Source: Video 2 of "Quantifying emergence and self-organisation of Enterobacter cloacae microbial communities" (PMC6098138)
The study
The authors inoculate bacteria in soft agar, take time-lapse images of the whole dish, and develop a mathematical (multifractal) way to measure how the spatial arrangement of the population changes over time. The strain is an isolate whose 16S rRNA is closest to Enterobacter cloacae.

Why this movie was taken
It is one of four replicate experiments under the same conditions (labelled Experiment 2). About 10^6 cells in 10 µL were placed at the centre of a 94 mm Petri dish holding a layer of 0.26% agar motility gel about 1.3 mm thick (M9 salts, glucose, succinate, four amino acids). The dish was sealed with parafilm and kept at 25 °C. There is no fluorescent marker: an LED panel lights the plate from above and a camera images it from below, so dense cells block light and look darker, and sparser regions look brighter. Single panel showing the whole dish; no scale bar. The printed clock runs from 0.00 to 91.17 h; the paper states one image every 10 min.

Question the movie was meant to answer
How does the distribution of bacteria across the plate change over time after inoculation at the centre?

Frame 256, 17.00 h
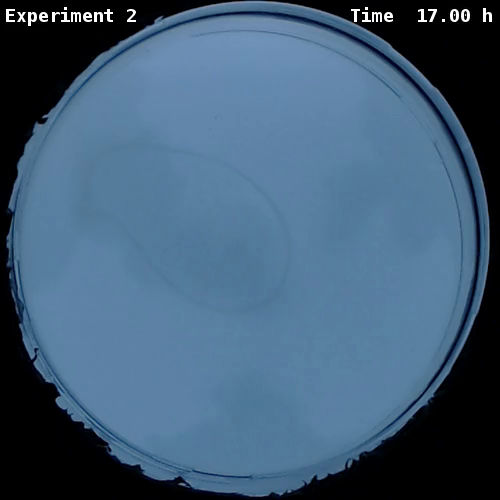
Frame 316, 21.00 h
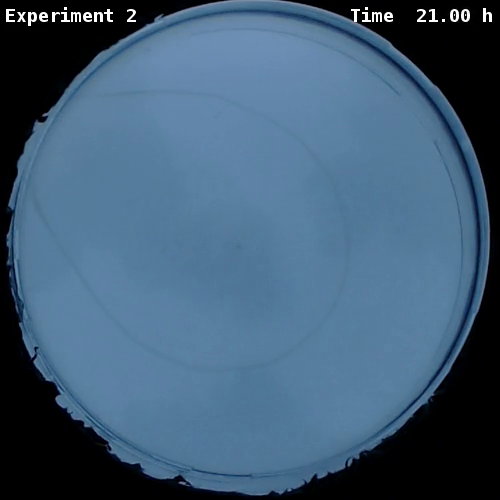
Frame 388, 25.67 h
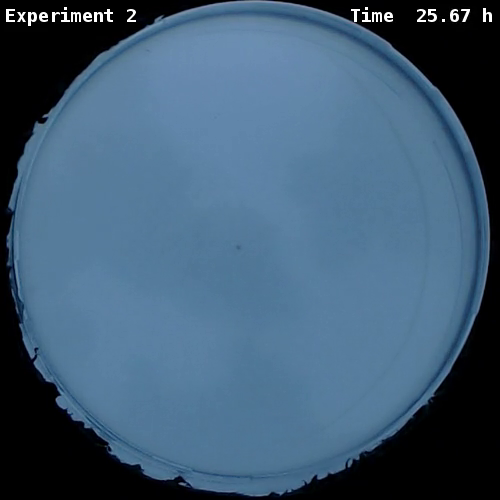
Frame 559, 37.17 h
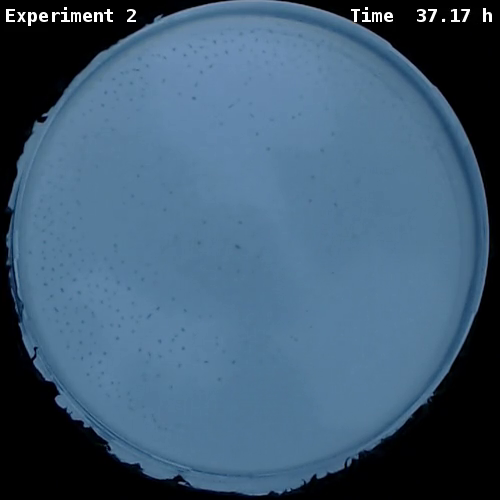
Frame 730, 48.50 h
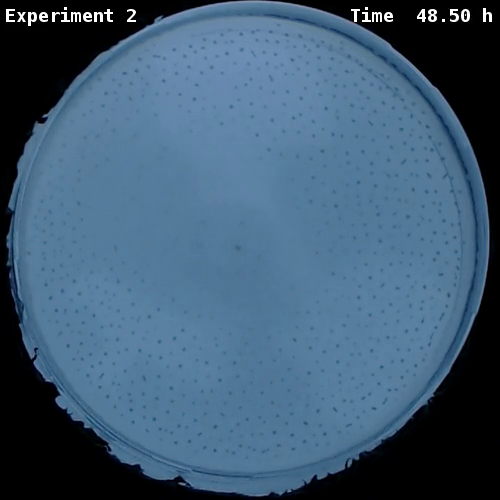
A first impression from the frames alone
Clusters dissolve in a travelling wave about 33 h after the band passed, as if the band starts a local clock. Seen (timings from the notes): clusters fade first near the centre and on the lobe side, then progressively toward the late-reached wall. The clearing moves at about 2.5 mm/h, close to the band's own pace, and most timed clusters fade about 32-35 h after the band. Formation follows a looser delay of about 13-20 h. Inference: passage of the band sets local conditions (nutrient left behind, cell number deposited) whose exhaustion fixes the end of clustering more tightly than its start. A single dish-wide cue, such as oxygen running out in the sealed plate, would not by itself produce this order. The background describes the changing distribution but not a delay of this kind.

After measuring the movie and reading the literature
Bacterial clusters dissolve in the swarm band's order
In four of four dishes, clusters of swimming bacteria disappear in roughly the same spatial order in which a dense band crossed the dish about 29-35 hours earlier, but the wait is not constant and its cause was not tested.

The decisive tests, moving the inoculum or changing the medium, cannot be run on these movies. What follows is timing, not cause.

A band of swimming bacteria spreads from the centre of each dish and later leaves hundreds of dark clusters, which eventually vanish. The first reader proposed that they vanish in a wave about 33 h after the band. I timed the band at every pixel and the appearance and fading of each cluster.

The order is real in four of four dishes, on 1,799 of 2,904 detected clusters. Fading follows band passage with rho 0.92 in Experiment 2 and 0.93, 0.90 and 0.82 in the replicates. It holds in 20 of 20 rings of equal distance from the centre, possible to test because the band is lopsided.

It is not a fixed timer. Bin-median delays run from 29.0 to 35.4 h, and the clearing moves at 2.2-3.1 mm/h against about 3.5 mm/h for the band. Formation, though more scattered, keeps a more constant average delay than fading does (slopes 0.84-1.05 against 1.26-1.54).

Fading goes with place more than cluster age. Neighbours scatter by 1.9-3.1 h in formation but 0.7-1.2 h in fading, and earlier formation does not mean earlier fading in three of four dishes; Experiment 4 shows a weak link (rho +0.22). Errors in formation time could hide more. Stronger clusters outlast their neighbours.

All four lobes point the same way, so the rig might bias band and clearing alike. Between dishes, the spatial pattern of band differences matches that of fading differences in six of six pairs, and of formation in one. Dish averages do not match: in three of six pairs the dish with the later band fades earlier, and Experiment 4 forms and fades early overall. A smooth surface also captures most of the order. An independent, slower clearing front therefore remains possible.

A contrast dip at 44-45 h in all dishes is an imaging artefact, since fixed dish edges blur too.

My best reading is that band arrival starts a local process, modified by a dish-level factor. Depletion is a guess. The passages and the four main figures of the paper say only that aggregates disintegrate several hours later. The nearest paper opened, PMC8759663, mixed E. cloacae uniformly and saw aggregates begin to dissolve after 36 h. New here is the measured order of dissolution; classic ring-and-spot papers could not be opened.

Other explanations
1. An independent clearing front (diffusing signal or neighbour-to-neighbour dissolution) that starts where the band started. For: it is slower than the band in 4 of 4 dishes, directions roughly agree (median difference 6-17 degrees; the widest 10% exceed 63 degrees in Exp 4), and neighbours fade within about 1 h. Against: it must reproduce the lopsided shape and the between-dish spatial differences. Not excluded; about 0.2, and may coexist.
2. A shared directional bias of the rig sets band and clearing separately. For: all four lobes point upper left, and own band adds only partial r 0.16-0.28 beyond a smooth surface. Against: between-dish spatial differences still track (6 of 6 pairs), and own band gives the highest rho in 4 of 4 dishes, though narrowly in Exp 3 (0.88 vs 0.84) and Exp 4 (0.82 vs 0.81). About 0.1.
3. One dish-wide cue in clock time, such as oxygen running out. Against: fading is spread (robust SD 3.6-5.0 h) and spatially ordered. About 0.03 as sole cause. A dish-level modifier is not excluded: Exp 4 is earlier overall.
4. Cluster age sets lifetime. Against: neighbour-demeaned rise-fade rho is slightly negative in 3 of 4 dishes. For: +0.22 in Exp 4, and raw fade vs rise r 0.31-0.53. Errors in rise time would weaken any such link. About 0.03.
5. Cluster strength. For: stronger clusters fade later than neighbours in 4 of 4 dishes (rho 0.37-0.49). A real secondary effect; alone cross-validated R2 0.10-0.28 against 0.62-0.84 for band.
6. Distance from centre or wall. Radius alone R2 0.14-0.48. Radius plus x and y equals or exceeds the band in 2 of 4 dishes (Exp 1 0.84 vs 0.84; Exp 4 0.63 vs 0.62) and falls below it in the other two (0.78 vs 0.81; 0.64 vs 0.70), so a smooth lopsided surface does as well.
7. Imaging artefact. Edge-sharpness drift is a few per cent over 47-60 h while cluster contrast falls to about zero in spatial order.

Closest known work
Nearest opened: PMC8759663 (keyword passages), macroscopic E. cloacae aggregates in soft agar mixed uniformly with cells. Aggregates begin at about 5 h, peak at 22.5 h, and begin to dissolve after 36 h; simulated aggregates dissolve when attractant falls below a threshold. Same: transient aggregates that end. Differs: cells start everywhere, and no spatial order of dissolution or band is given in the passages read. Compatible with a clock from local population arrival, but conditions differ, so it is not a test.
What is left as new: the measured spatial order of dissolution, matching the earlier band and running more slowly, in four dishes of one strain.
PMC6098138 (source, opened): aggregates disintegrate; order not found.
PMC3789734 (keyword passages): simulated E. coli leaving static droplets in the wake of a ring; the passages read report stable clusters.
PMC6448878 (keyword search only, no match): E. cloacae band speeds, from its abstract.
From memory, not tested: classic E. coli and Salmonella ring-and-spot work (Budrene and Berg; Woodward and colleagues) may describe aggregates that dissolve behind a ring. Not found in the open collection; one guessed id was unavailable. It could lower the novelty.

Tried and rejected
A constant delay and equal wave speeds were rejected (slopes 1.26-1.54 in 4 of 4 dishes; dish offsets opposite to the band in 3 of 6 pairs). Cluster age as the main timer was not supported in 3 of 4 dishes; Exp 4 shows a weak positive link. A rotated band map as null gave median rho 0.11-0.42; its maximum of 0.70-0.80 stayed below the unrotated value in 4 of 4 dishes, narrowly in Exp 4 (0.80 vs 0.82). The contrast dip at 44-45 h was rejected as imaging because fixed dish edges blur at the same time. Local mean brightness aligned to the band showed no clean common change at fading; condensation-like patches confound it. Central clusters (<12 mm; n=7-39 per dish) fade at a median 47.8-52.2 h, but band time there is mostly undefined, so they are no test. I dropped my earlier wording that a later band in one dish means later fading: it holds for the spatial pattern, not for dish averages.

